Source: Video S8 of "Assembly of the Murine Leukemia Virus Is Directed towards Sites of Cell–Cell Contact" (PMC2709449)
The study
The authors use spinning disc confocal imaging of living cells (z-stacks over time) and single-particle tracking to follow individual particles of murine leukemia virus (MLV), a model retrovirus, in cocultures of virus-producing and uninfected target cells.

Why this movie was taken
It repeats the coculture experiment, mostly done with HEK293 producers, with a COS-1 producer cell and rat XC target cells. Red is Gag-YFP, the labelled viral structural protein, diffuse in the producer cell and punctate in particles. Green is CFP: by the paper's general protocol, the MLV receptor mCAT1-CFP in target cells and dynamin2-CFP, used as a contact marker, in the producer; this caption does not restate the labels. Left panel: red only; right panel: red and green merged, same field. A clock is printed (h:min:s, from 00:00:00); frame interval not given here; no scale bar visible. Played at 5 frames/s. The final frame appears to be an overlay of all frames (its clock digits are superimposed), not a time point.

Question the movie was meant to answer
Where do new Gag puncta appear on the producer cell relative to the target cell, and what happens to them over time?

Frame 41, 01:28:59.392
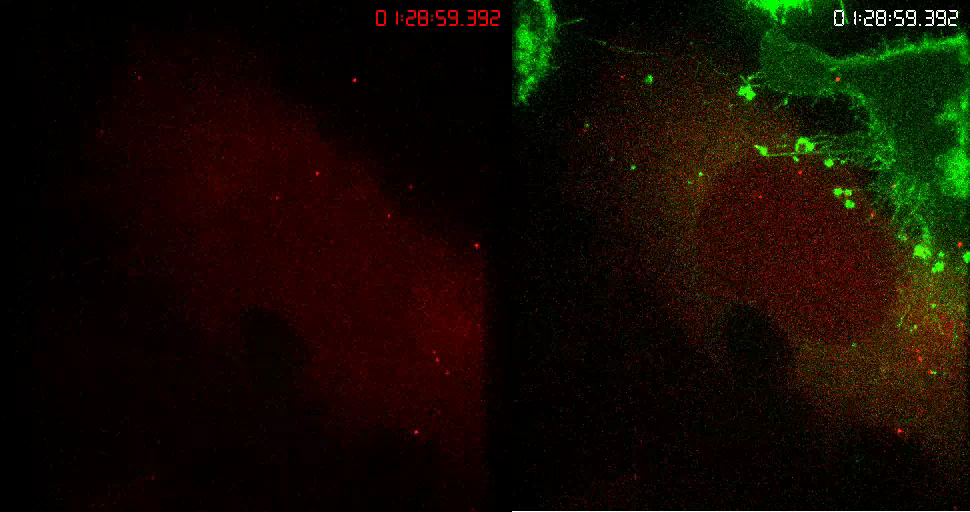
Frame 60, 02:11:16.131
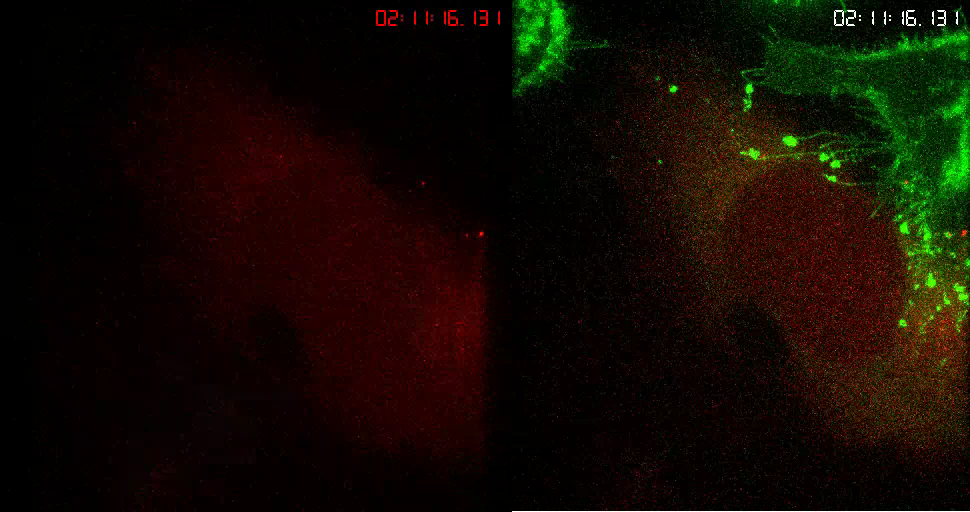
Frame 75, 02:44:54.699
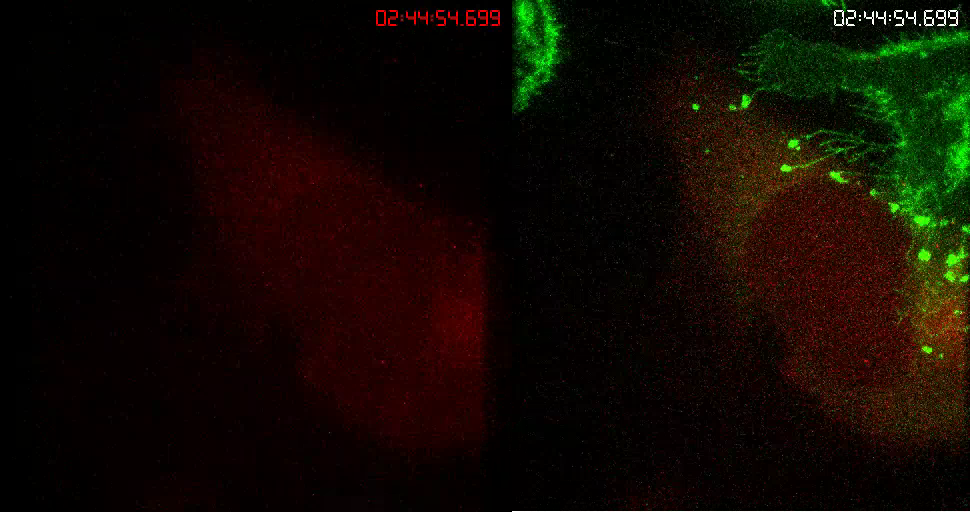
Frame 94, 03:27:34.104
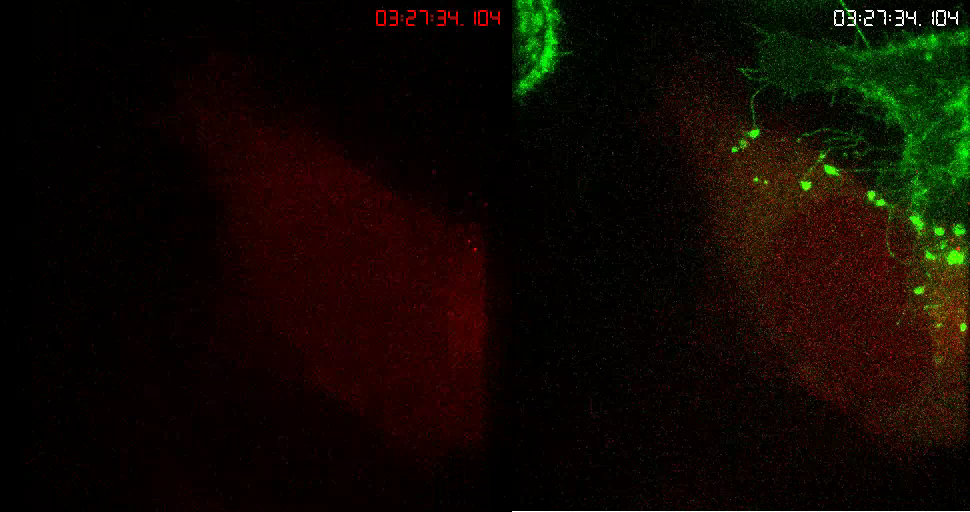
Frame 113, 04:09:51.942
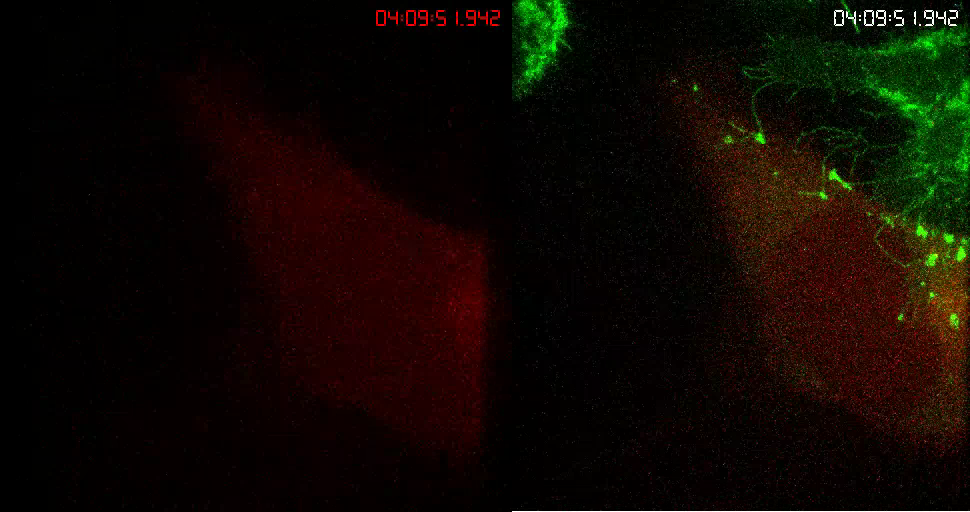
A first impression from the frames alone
Untethered CFP fragments, possibly receptor-bearing target membrane torn off and left on the producer. Seen: several CFP knobs lose visible filaments and remain as separate spots on the producer. Some travel with its retreating margin or move from its far tip toward an anchored knob. Small CFP spots are already scattered over the producer at the start. Inference: adhesion strong enough to survive shaft breakage could leave target membrane and mCAT1 on the producer. That transfer could give the producer receptor it otherwise lacks and trap its own particles. Thin tethers below detection or producer dynamin2-CFP structures could look the same.

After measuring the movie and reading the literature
Receptor-bearing membrane bits from neighbours on virus-producing cells
In one movie with the right labels, spots carrying the uninfected cell's virus receptor sit apart from that cell within the outline of the virus-producing cell, and in this movie similar spots leave and join the tips of thin projections.

Missing first: no movie has an Env-free producer, a separate dynamin2 colour beside receptor, an endosome marker or a test of receptor function, so cause and consequence are untested.

When an uninfected cell touches an MLV-producing cell, its filopodia end in bright knobs on the producer. The first reader thought some knobs come loose and leave receptor-bearing membrane behind. Separate spots in S8 are real. Three were followed. One leaves one knob and merges with another in frames 34-39. One crosses the nuclear projection in frames 47-55; no straight tether beats background in 49-53, but one may in 47, 48 and 54. One far spot drifts inward with the retracting producer over frames 41-83. Against a general 'untethered' label, faint threads link satellites to the long protrusion's knob in frames 78-87 and 110-114.

S8 alone cannot say whose CFP this is. Table S2 confirms receptor-CFP targets, but producers in this protocol also carry dynamin2-CFP. S7 is the one movie opened that can decide: its producer has no dynamin2-CFP. CFP-only bodies lie within its outline, 532 detections, over 20 times denser than outside; 4 of 11 long tracks stay at least 58 px from the target. Green-to-red ratio excludes Gag-YFP bleed-through, and the producer's diffuse green gives no sign of its own mCAT1-CFP. Figure S2A, receptor only, shows similar spots. So target-derived receptor can sit apart from the target, within the producer's outline: one cell pair filmed, one fixed example.

The mechanism is inferred. Merging, movement and threads fit uptake into the producer better than torn membrane left on its surface. Against this, budding was followed in one of three S8 spots and no S7 track; the longest S7 track is nearly stationary near the contact and may be a knob; S7 counts fall from about eight to one to four; and S8 far spots fall from 19 to none, with bleaching and retraction as confounders. Nothing shows usable receptor on the producer or trapped particles; red at these spots could be bleed-through.

The passages of the paper I read describe endocytic anchoring and contact down-regulation, not detached bodies. The nearest paper opened, Izumida 2016, reports fragments of mCAT1 target cells internalised by MLV Env-expressing cells, though not with full-length Env. What remains new is tagged receptor in separate bodies without evident fusion and one live knob-to-knob transfer. The paper's reference 14 was unavailable and could contain it. A decisive test would use separate colours for receptor, dynamin2 and endosomes, and producers with and without Env.

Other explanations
1. Producer dynamin2-CFP only, for bright S8 spots: about 0.1. For: S8 probably has dynamin2-CFP, and S6 shows it makes bright puncta. Against: S6 bright puncta hug the contact at up to 2.5-3.4x cytosol, S8 far spots reach 8-10x far from contact, S7 has spots without it. Caution: the S6 detector also fired 15-25 times per frame away from the contact, which by eye was cytosolic noise, and thresholds and expression differ. Dim S8 spots may be dynamin2.
2. Thin tethers (beads on filopodia or threads) as the whole story: about 0.15. For: threads in frames 78-87 and 110-114, and frames 47, 48 and 54 exceed the tether null. Against: null in 49-53 and knob-to-knob exchange.
3. Detached fragments stuck on the outer surface rather than taken up: about 0.25, depth unresolved.
4. Remnants left before imaging or by out-of-field targets: likely for spots present at frame 1 in S7 and S8. In S7 two of the four distant long tracks share one nearly fixed site, near (199,170), which may be a remnant of the long filament seen early.
5. YFP bleed-through, drift or repeated frames: rejected.

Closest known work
PMC4717186 (opened in parts; Izumida 2016): fragments of dye-labelled mCAT1 target cells are internalised into ecotropic MLV Env-expressing 293T cells and lie in CD63 compartments. Same: Env, receptor, direction and endocytic reading. Different: fusogenic R-truncated Env in syncytia; it saw no dots with full-length R-peptide Env, which counts against simple extension to this system; dots not resolved live. Left as new here: tagged receptor itself in separate bodies without evident cell fusion (one movie, S7), and one live knob-to-knob transfer (S8).
PMC11031382 (abstract only): CD32+ nanoprotrusions deposit receptor patches on T cells.
PMC5836524, PMC6781437, PMC3946293 (abstracts only): Eph/ephrin and VE-cadherin trans-endocytosis.
The source's reference 14, cited for endocytic anchoring, was not found openly and not read; it may already show this.

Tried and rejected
YFP bleed-through, drift and duplicate frames rejected. A looser first S7 detector fired equally on background (15 inside, 15 outside at frame 1) and was replaced. The stricter one still gave 223 detections outside the producer, largely in a few patches of the field that were not identified. Radial tether test covers straight lines only and went against 'untethered' in 3 of 8 frames with a null. Red excess at S8 spots (a few to about 20 levels) cannot separate trapped Gag from CFP bleed. Depth not resolved. No Env-free producer among the movies.

